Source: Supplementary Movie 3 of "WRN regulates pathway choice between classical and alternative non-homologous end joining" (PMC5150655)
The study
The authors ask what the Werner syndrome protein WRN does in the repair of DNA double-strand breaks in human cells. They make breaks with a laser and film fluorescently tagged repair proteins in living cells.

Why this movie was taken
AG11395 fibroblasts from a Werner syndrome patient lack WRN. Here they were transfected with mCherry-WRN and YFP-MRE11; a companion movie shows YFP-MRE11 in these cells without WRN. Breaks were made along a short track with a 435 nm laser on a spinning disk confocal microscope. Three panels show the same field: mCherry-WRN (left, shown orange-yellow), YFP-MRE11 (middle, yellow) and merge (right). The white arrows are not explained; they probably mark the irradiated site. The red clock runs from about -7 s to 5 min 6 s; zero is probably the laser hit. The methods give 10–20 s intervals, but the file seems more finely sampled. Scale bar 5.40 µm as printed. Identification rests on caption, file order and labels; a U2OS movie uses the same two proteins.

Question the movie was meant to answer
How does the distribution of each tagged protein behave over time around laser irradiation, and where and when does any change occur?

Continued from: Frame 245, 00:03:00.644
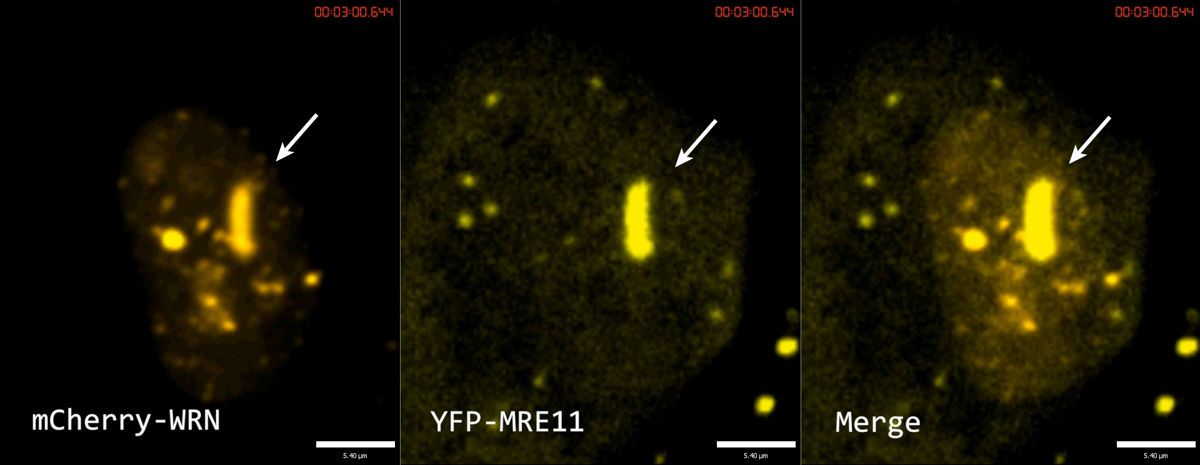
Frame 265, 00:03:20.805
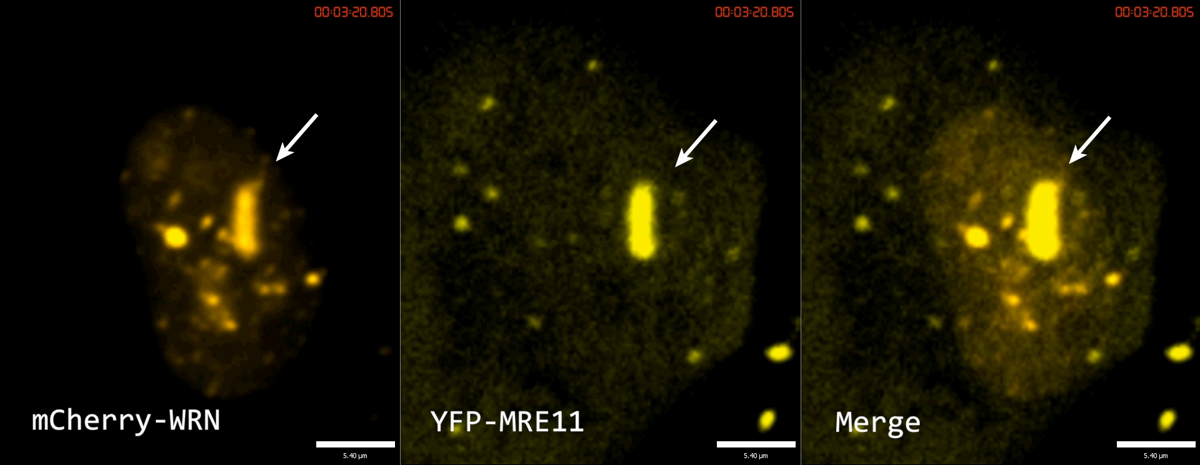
The damaged DNA keeps both repair proteins at about 201 s. The MRE11 track keeps its length and width, so its near-steady state continues, although saturation still hides change in the core. The WRN track dims very slightly more along its crest but broadens, and its total signal stays level with its broader end still loaded. This argues against WRN release and supports a small tilt or focus change. The small WRN focus beside the largest one brightens again, which fits the same tilt.

The track moves about 0.3 µm, while WRN foci in the opposite half of the nucleus shift by only about 0.1–0.2 µm. Slight nuclear rotation or deformation, carrying the chromatin, therefore explains the movement better than repair proteins sliding along DNA.

The edge of the MRE11 haze beside the nucleus advances again, by almost 1 µm, which strengthens the reading of a moving cell margin. A punctum just inside that edge appears to travel roughly 3 µm, if it is the same one, as a transported vesicle could. The largest WRN focus still gathers no matching MRE11.

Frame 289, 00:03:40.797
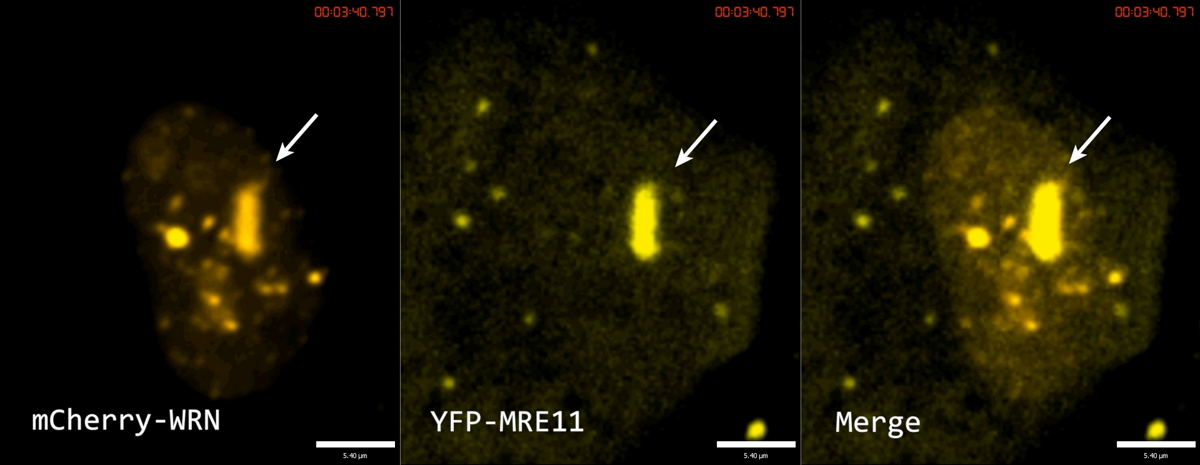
The damaged DNA still holds both proteins at about 221 s, and MRE11 shows no clear loss. The MRE11 track keeps its length, and its width at either end changes by little more than a tenth of a micrometre, too little to separate from noise; saturation still hides the core. WRN's crest is now at its dimmest since loading, but the track is also broad and its total signal nearly unchanged, so blur from a tilted or refocused track again fits better than release.

The track moves about 0.2–0.3 µm with the nucleus, and the cell margin beside it advances by roughly another 0.5 µm, so this part of the cell is probably still spreading slowly. One bright MRE11-channel body beyond that margin vanishes and its neighbour shifts by about 1 µm. A punctum also appears inside the margin, but across 20 s it cannot be matched securely to an earlier one, so directed transport remains a guess.

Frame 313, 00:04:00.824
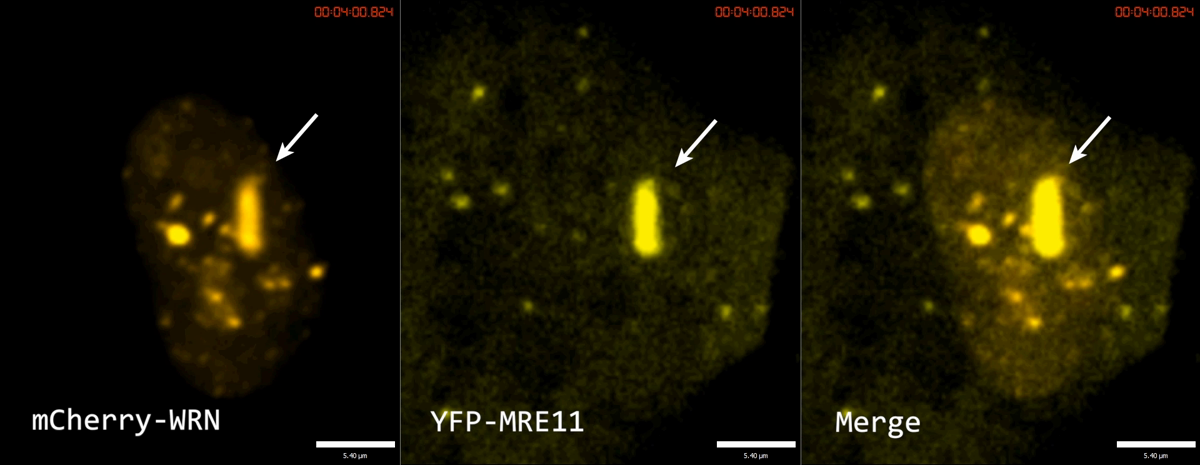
The damaged DNA still holds both repair proteins at about 241 s, and MRE11 shows no progressive loss. The MRE11 track keeps its length and its shape at both ends, although saturation still hides the core. The WRN track sharpens: its crest brightens again while its total signal barely changes. The dimmer crest of the last minute was therefore probably tilt or focus, not WRN leaving. The small WRN focus beside the largest one brightens by about a quarter, while foci in the opposite half of the nucleus keep fading, as a tilting nucleus could produce; transfer of WRN between foci remains possible. The large WRN foci remain without matching MRE11.

The track moves about 0.3–0.4 µm and the largest WRN focus slightly less, as a gently rotating or deforming nucleus would carry them. The nearby cell margin advances faster this time, by about 1 µm, so the cell is probably still spreading there. A second faint punctum appears just inside it, while the bright body beyond it disappears, having moved away or left focus.

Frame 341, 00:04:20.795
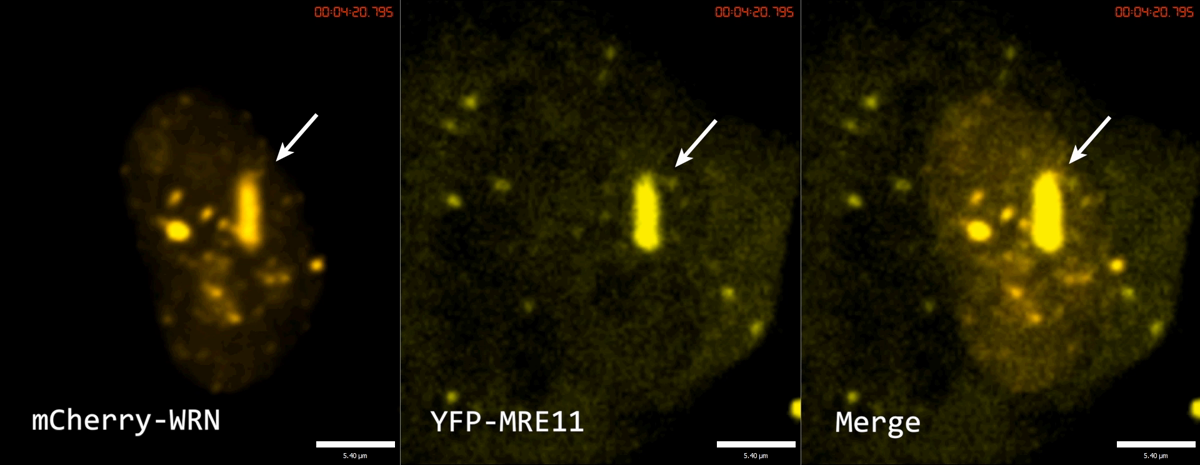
The damaged DNA still holds both repair proteins at about 261 s, with no clear net loading or loss. The MRE11 track keeps its length, but its end nearest the arrow is now visibly tapered, narrower by roughly 0.2–0.3 µm. Its total signal falls by no more than about 5%, so a tilting or refocusing track explains the taper at least as well as MRE11 release there, although saturation still hides the core. WRN remains along the whole track, with a brighter, sharper crest. Smaller WRN foci in the half of the nucleus away from the arrow weaken, while the one beside the largest focus brightens by almost a fifth; the largest stays bright without matching MRE11. Opposite changes on the two sides favour nuclear tilt over WRN transfer to the lesions.

The track and largest WRN focus move about 0.3 µm, but a WRN focus at the nuclear edge nearest the advancing margin moves about 0.5 µm, supporting gentle nuclear rotation or deformation. That cell margin becomes rounder and advances slightly. Two MRE11-channel puncta inside it may have moved over 1 µm each. A bright body reappears beyond the margin, so the one lost at 241 s may only have left view.

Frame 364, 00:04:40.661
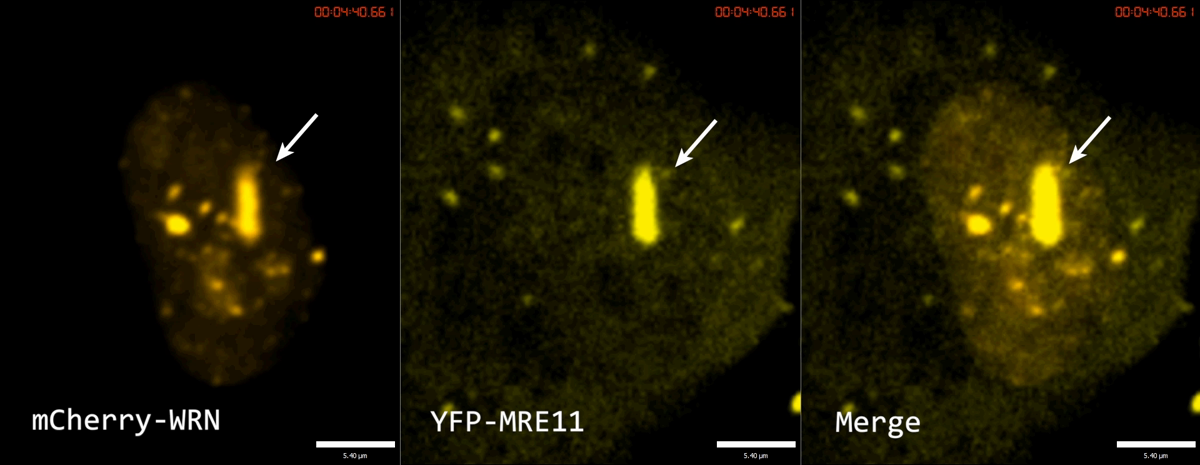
The damaged DNA still holds both repair proteins at about 281 s, and neither shows net loading or loss. The MRE11 track keeps its length, and the slight taper at its end nearest the arrow persists without shortening it, so progressive release remains unsupported, although saturation hides the core. WRN stays along the whole track, and its largest focus still gathers no matching MRE11.

The track and largest WRN focus both move about 0.5 µm, while the WRN focus at the nuclear edge moves slightly farther. Most of this step is therefore the nucleus shifting as a whole, carrying its lesions with it, with only a little rotation or deformation.

The nearby cell margin pushes out locally by about 1 µm into a pointed corner with a faint MRE11-channel spot at its tip, probably a small protrusion of the spreading edge. The cytoplasmic puncta rearrange again, too freely to match individually across 20 s.

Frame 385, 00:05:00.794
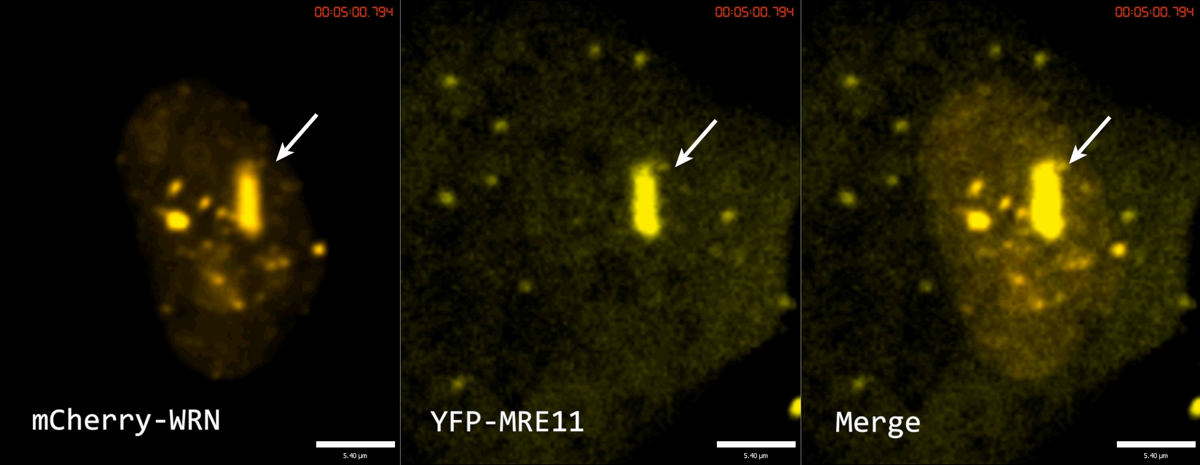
The damaged DNA still holds both repair proteins about 301 s after the probable hit, without clear net loading or loss. MRE11's track is blunt again at the end nearest the arrow. The taper seen at 261 and 281 s has therefore reversed, which favours a tilting track over progressive release there. That end looks slightly patchy, so minor loss cannot be excluded, and saturation still hides the core. WRN remains along the whole track, now after about 280 s beside MRE11. The small WRN focus beside the largest one brightens again, while the central cluster keeps fading. The two proteins can share this damaged site for minutes, but this one cell cannot show whether WRN limits how much MRE11 binds.

The track and largest WRN focus move together by about 0.3 µm, and the focus at the nuclear edge slightly farther, again fitting chromatin carried by the nucleus. The pointed corner of the cell margin keeps its position to within a few tenths of a micrometre, with a brighter MRE11-channel spot at its tip, so the protrusion persists for at least 20 s. A spreading edge, a fibre pulling on the membrane or a local attachment could hold it.

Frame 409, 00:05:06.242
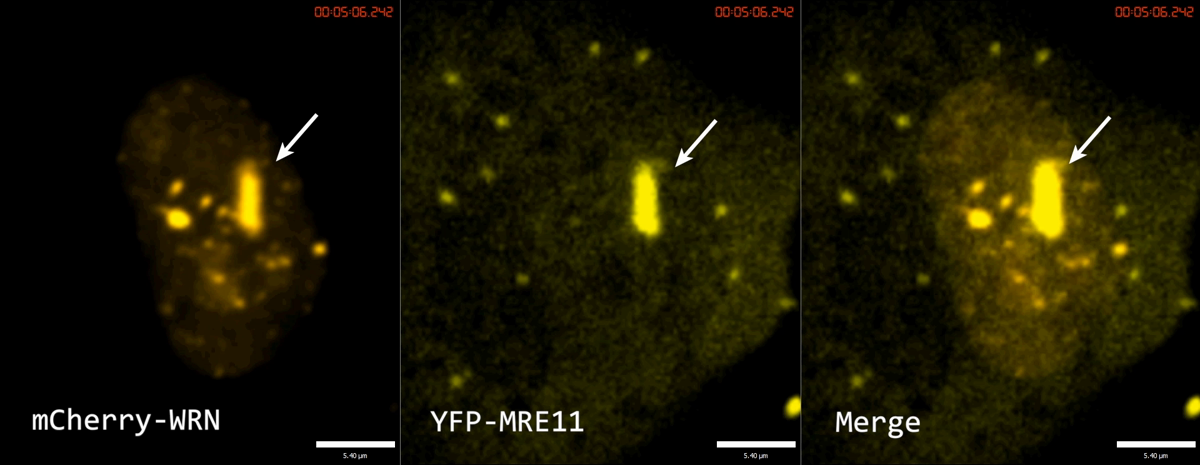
The damaged DNA still holds both repair proteins at about 306 s, the end of the clock's range, with no clear change over this short 5.4 s step. MRE11's track keeps its length, but its end nearest the arrow tapers again. That end was blunt seconds earlier, so a tilting track or noise explains the taper better than progressive MRE11 release. WRN remains along the whole track, and its largest focus still gathers no matching MRE11.

The shorter step lets several MRE11-channel puncta be matched more securely: most move no more than about 0.6 µm. One brightens sharply between the nuclear edge and the cell margin, about 1 µm from where a fainter, elongated spot lay, so it probably moved and came into focus, as a vesicle could. The pointed corner of the margin is still in place.

Overall, WRN loads within seconds and MRE11 over roughly the first 100 s, then both are held at the lesions at near-steady totals, slightly below their peaks. Restored WRN therefore does not prevent MRE11 from staying at the lesions; whether it limits how much binds needs the WRN-lacking cells.

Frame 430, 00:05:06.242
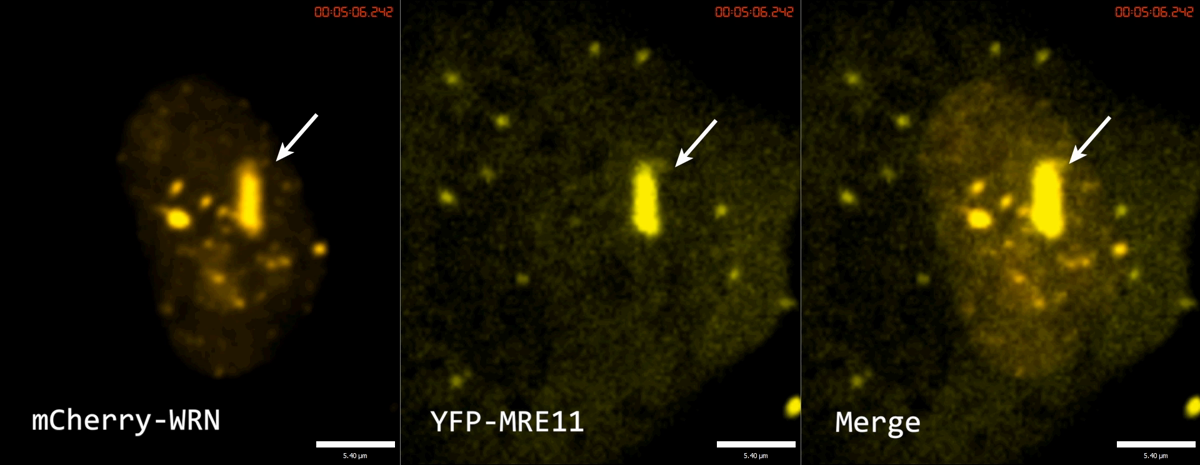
Neither repair protein changed on the damaged DNA, because the cell's recorded time has ended: the clock still reads about 306 s, and even the cytoplasmic MRE11 puncta, which moved in every real interval, are motionless. This is almost certainly the last image held on screen, so it adds no evidence that WRN or MRE11 stays bound beyond five minutes, and it cannot settle whether the taper at one end of the MRE11 track is early loss or tilt.

What the cell has shown is a near-steady total at the lesions, not immobile protein: individual MRE11 or WRN molecules could still be binding and leaving within seconds. The record also stops with both proteins in place, so their release, and completion of repair, lie outside what this movie shows.

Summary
Cells repair double-strand breaks by loading enzymes from a mobile pool onto damaged chromatin. MRE11, within the MRE11-RAD50-NBS1 complex, is known to sense and resect ends; WRN is a helicase and exonuclease. At -7 s in this WRN-restored patient fibroblast, WRN occupied foci and patches over a weak nucleoplasmic pool, while MRE11 was diffuse. By 0 s, probably the first image after the hit, WRN had formed a track about 3.5 µm long, with only a faint MRE11 line. By 21 s both proteins marked a track about 4.5–5 µm long. WRN nearly levelled off by 41–61 s; MRE11 kept rising until about 80–100 s. Both tracks lost about a tenth of their signal and slimmed slightly by 120–140 s, then changed little until 306 s, apart from changes of sharpness and taper best explained by focus or tilt. After the first minute neither spread detectably along chromatin or displaced the other. The track moved roughly 3 µm with the nucleus. Between 0 and 61 s the central WRN foci and patches lost about a third of their signal while total nuclear WRN held, so they probably fed the lesions together with the nucleoplasm.

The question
Both proteins gather on the same track inside the nucleus: WRN by 0 s, MRE11 faintly at 0 s and strongly by 21 s. WRN plateaus by about one minute and MRE11 by about 100 s; both remain at 306 s. For comparison, WRN in HeLa cells was reported within a second of a 435 nm hit, with a plateau at 30 s [PMC3927811]. The movie answers where and broadly when clearly, comparing -7, 0, 21, 61 and 101 s, then 141–306 s. It answers exact kinetics only partly: exposures are about 20 s apart, bleaching may hide early MRE11, and MRE11 saturates on display. Other work reports that WRN lowers MRE11 recruitment to favour classical end joining [PMC8590104]. In the companion WRN-lacking cell the MRE11 track keeps growing until about 140–200 s, longer than here, which fits that idea, but single cells with different expression and display cannot establish it. Release lies beyond the recording.

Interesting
First, WRN redistributes inside the nucleus. The central foci and patches fade from the moment the track loads and lose about 70% by 306 s; the largest focus loses about a third. Bleaching alone explains the early loss poorly, because total nuclear WRN holds after 0 s and mCherry in the companion movie barely fades over the first two minutes. After about 160 s a small focus beside the largest one brightens almost threefold while the opposite half fades, which tilt could mimic. Confidence is moderate for early release and low for the late changes. Nucleolar and PML markers, z-stacks, unirradiated controls and FRAP of each focus type would test it.

Second, nuclear MRE11 was displayed about three times brighter than the surrounding haze before irradiation, fell by almost 30% at the hit, and was only about 1.2 times the haze by 101 s. Laser bleaching probably causes much of the first drop, since irradiated U2OS nuclei in the companion movie lose about 40% and an unirradiated neighbour about 15%; capture may add to it. Confidence is high for the loss and moderate for its cause. Off-nucleus and low-dose laser controls, with summed nuclear intensity, would help.

Third, the cell margin beside the nucleus advances about 5 µm, mostly after 160 s, while the MRE11 haze there brightens and the nucleus drifts and gently deforms. Local spreading may push or pull the nucleus. Confidence is fairly high for the movement but low for a link to damage. Membrane and actin markers in mock-irradiated cells would test it.

